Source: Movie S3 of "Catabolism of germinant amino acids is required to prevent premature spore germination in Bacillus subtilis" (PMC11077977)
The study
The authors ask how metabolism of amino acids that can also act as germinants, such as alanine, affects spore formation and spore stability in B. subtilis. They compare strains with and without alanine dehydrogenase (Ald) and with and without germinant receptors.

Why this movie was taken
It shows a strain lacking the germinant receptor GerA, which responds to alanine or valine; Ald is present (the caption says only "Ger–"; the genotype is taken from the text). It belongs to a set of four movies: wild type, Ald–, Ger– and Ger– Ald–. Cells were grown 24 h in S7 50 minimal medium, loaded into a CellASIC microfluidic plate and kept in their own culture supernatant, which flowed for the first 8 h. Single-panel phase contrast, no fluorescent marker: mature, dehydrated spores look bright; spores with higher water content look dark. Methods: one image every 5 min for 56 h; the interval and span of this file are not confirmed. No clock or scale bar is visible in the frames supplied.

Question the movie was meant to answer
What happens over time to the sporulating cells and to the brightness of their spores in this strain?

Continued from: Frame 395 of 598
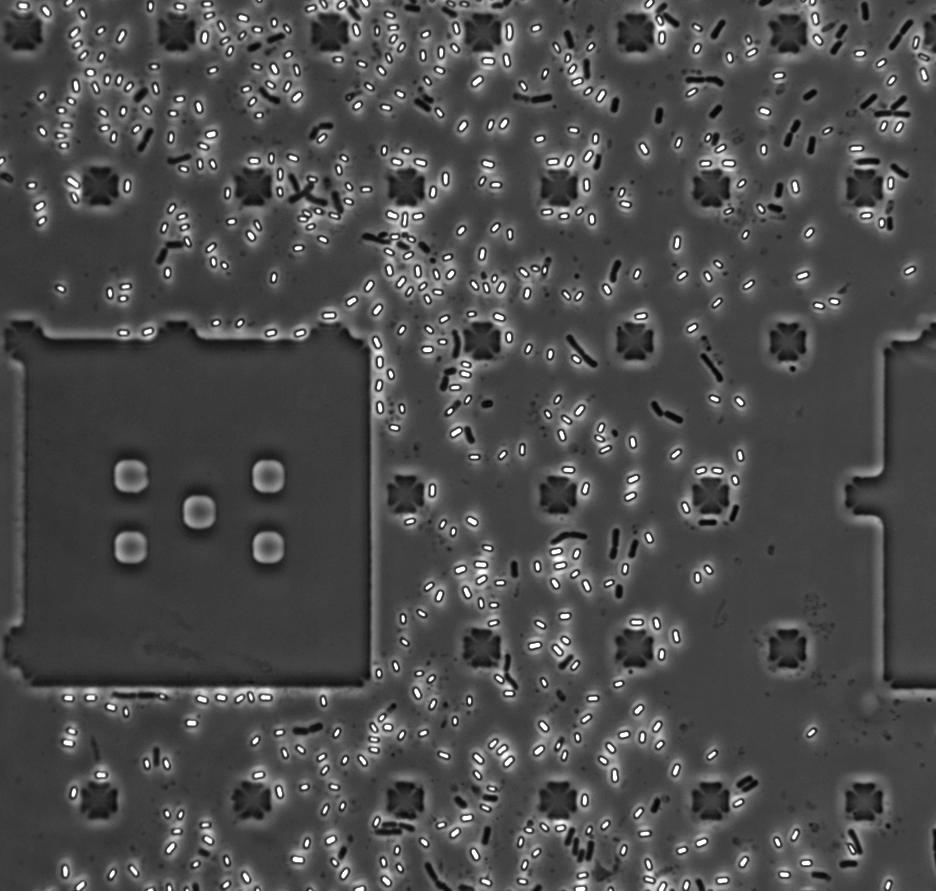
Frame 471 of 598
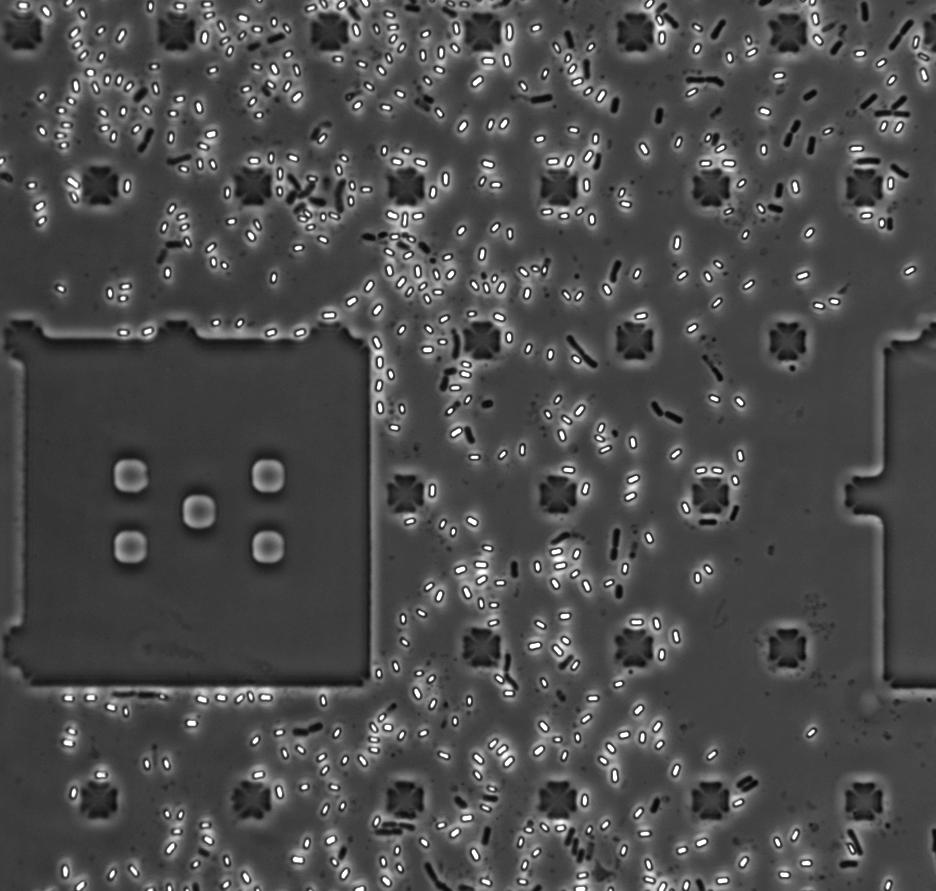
Two more divisions enlarge the growing lineage while arrested rods keep dying around it. Beside the upper pillar, one descendant splits early in the interval and its neighbour about two hours later if the 5 min timing holds, so five cells now descend from the one stubby founder; the fifth elongates into a long, curved rod. Those two needed roughly 15 to 17 h since their own birth, longer than the generation before, as expected if growth is running down a limited supply. Expanding cells push nearby spores into new orientations without changing their brightness.

The ghost below the block shrinks to a faint trace. The pale cell by the upper pillar lasted longer, so envelope breakdown probably varies with each cell's autolysin activity. Nearby, a dark rod flanked by two bright spores thins and pales early, then breaks down to specks; the spores stay bright, though phase contrast cannot tell us how much alanine the rod leaked.

The curved chain near the lower central pillars loses one end, and a long rod among the central pillars stays dense until late. Between the central and lower pillars, one last mother cell fades and frees a bright spore.

I see no sudden spore darkening. The population is mostly stable spores, arrested rods and one small growing clone.

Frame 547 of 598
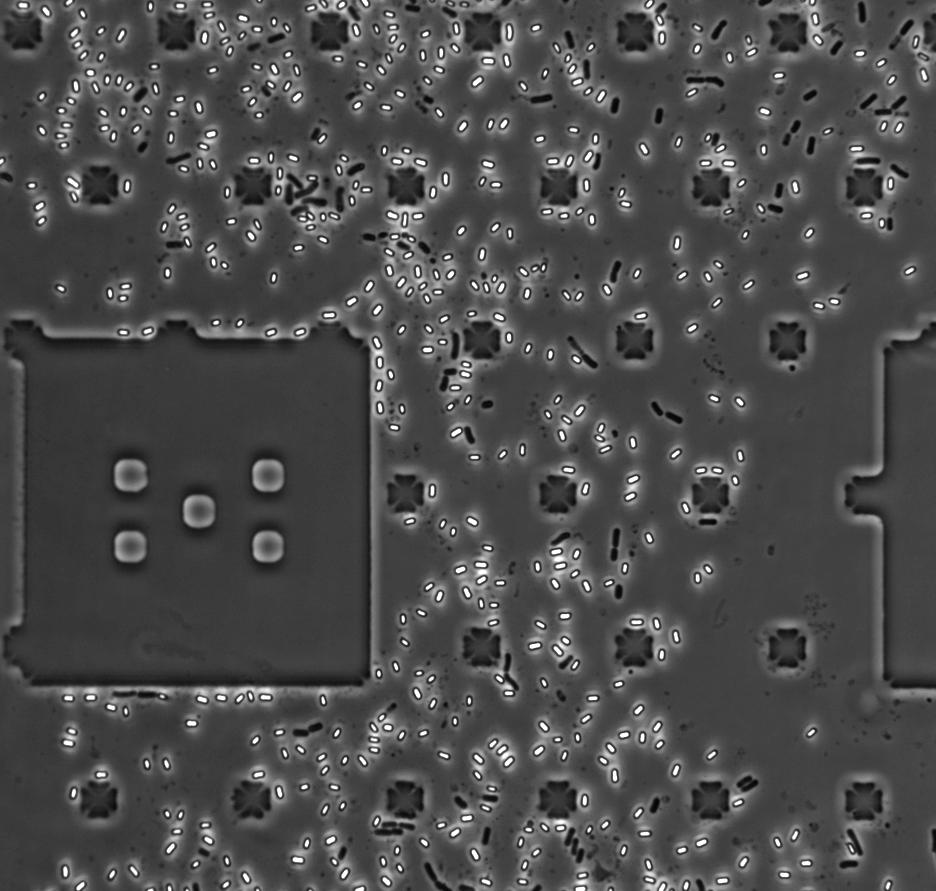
The growing clone divides once more while arrested rods keep disintegrating one compartment at a time. Beside the upper pillar, the long curved rod pinches near its middle and splits, and the freed half swings away from its sister. This accounts for the rod that appears at the cluster's far side and brings the clone to six living cells. The others lengthen slowly, and bright spores lying between them are nudged but stay bright. Division after such long elongation shows that the clone still has nutrients, probably from dead neighbours now that flow would have stopped, though the movie cannot trace the source.

The long rod among the central pillars breaks into specks within about the first hour, if the 5 min timing holds, and these then linger: dense contents fail first, envelope fragments persist. A dark rod beside the next pillar down also disappears early, yet the spores around that pillar stay bright. Among the upper pillars, chains shorten by losing single members, and a pair above the block loses one member.

I see no sudden spore darkening. Without GerA, the cores remain dehydrated despite death and growth around them, although the alanine reaching them is unknown.

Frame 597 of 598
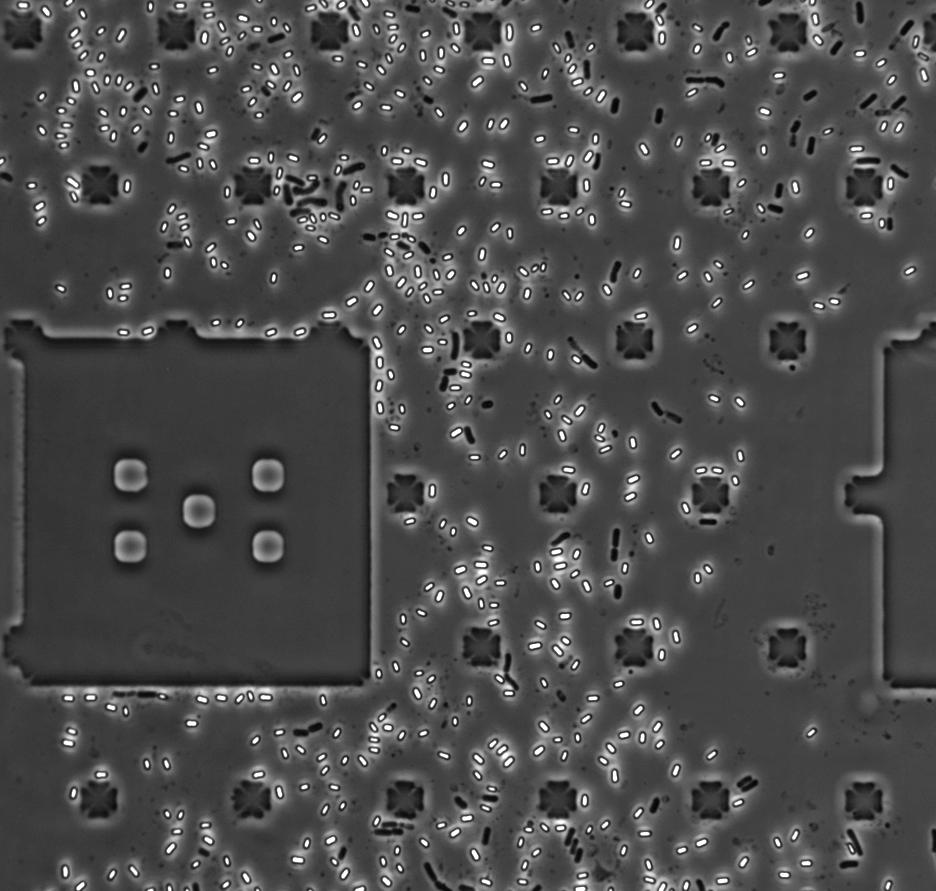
The population ends as stable, dehydrated spores among arrested rods, with one small clone still growing. Beside the upper pillar, the six descendants of the single stubby cell lengthen modestly and curve around one another; I see no further division in this last stretch. The neighbouring arrested rod has kept roughly its original length, so this growth is a property of one lineage rather than of all surviving rods. The founder was dark from the first frame, so whether it was a vegetative survivor or a spore that germinated earlier cannot be told here.

Elsewhere attrition continues: in another end-to-end pair, right of the central pillars, the lower cell thins and pales from the first part of the interval while its partner stays dense, so loss is still compartment by compartment.

Free spores stay bright, even those touching growing cells, apart from the grey spore near the field edge that was dull before release. Over the whole movie, Ger– mother cells released bright spores that stayed dehydrated. That fits a need for GerA in alanine-triggered germination, but attributing it to GerA needs the companion strains.

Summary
Starved *B. subtilis* mother cells finish drying phase-bright forespores and lyse to release them, most rods without a visible spore arrest and many die, and one cell founds a small growing clone. Times assume 5 min per frame. Some forespores are still brightening in the first hours. Release is frequent for about 7 h (to frame 85), roughly halves by frame 167, and falls below one an hour after frame 319; the last clear case is near frame 457 (38 h). Of two mother cells above the large block, one frees its spore by about 10 h and the other at about 17 h. Dying rods usually lose dense contents first and leave ghosts or specks, often one chain member at a time. Beside an upper pillar, a stubby dark cell divides repeatedly from about frame 85, leaving six living descendants and one lysed one.

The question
The movie answers the descriptive question clearly: Ger– mother cells lyse asynchronously, and their released spores overwhelmingly stay bright. Spores that left their positions abruptly reappeared bright nearby, on release; I found no spore that suddenly darkened. One exception is partial: a forespore already dull at frame 1 was released near frame 110 and dimmed a little further. A few others at the edges or in crowded groups could have escaped me.

The causal question is answered only by comparison. In the companion movies, Ald– spores darken in large numbers and rods multiply, whereas Ger– Ald– spores stay bright, so darkening without Ald depends on the receptor. Wild type mostly stays bright too, so with Ald present the effect of losing GerA is small in these fields. Alanine was not measured, and brightness does not establish viability.

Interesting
1. One cell grows while its neighbours arrest. It doubles in under 5 h, its daughters take about 11 to 15 h, and later cells longer still. Growth and lineage are clear; the food and the founder's origin are not. It was stubby and dark at frame 1, so it may have been a survivor or an earlier germinated spore. Rods also multiply in Ger– Ald–. Growth reporters, earlier filming and continuous flow would test this.

2. Chain neighbours, and even sisters within the growing clone, die hours apart in shared medium, suggesting cell-intrinsic timing. The pattern is clear; its cause is not. Membrane-potential and permeability dyes, plus autolysin mutants, could separate energy collapse from wall digestion.

3. Mother cells kept bright forespores for very different times, one for about 17 h and a few for nearly 30 h. Lysis may therefore be timed separately from core dehydration. Tracking many cells with a late mother-cell (σK) reporter and lytic-enzyme mutants (CwlC, CwlH) would test this.

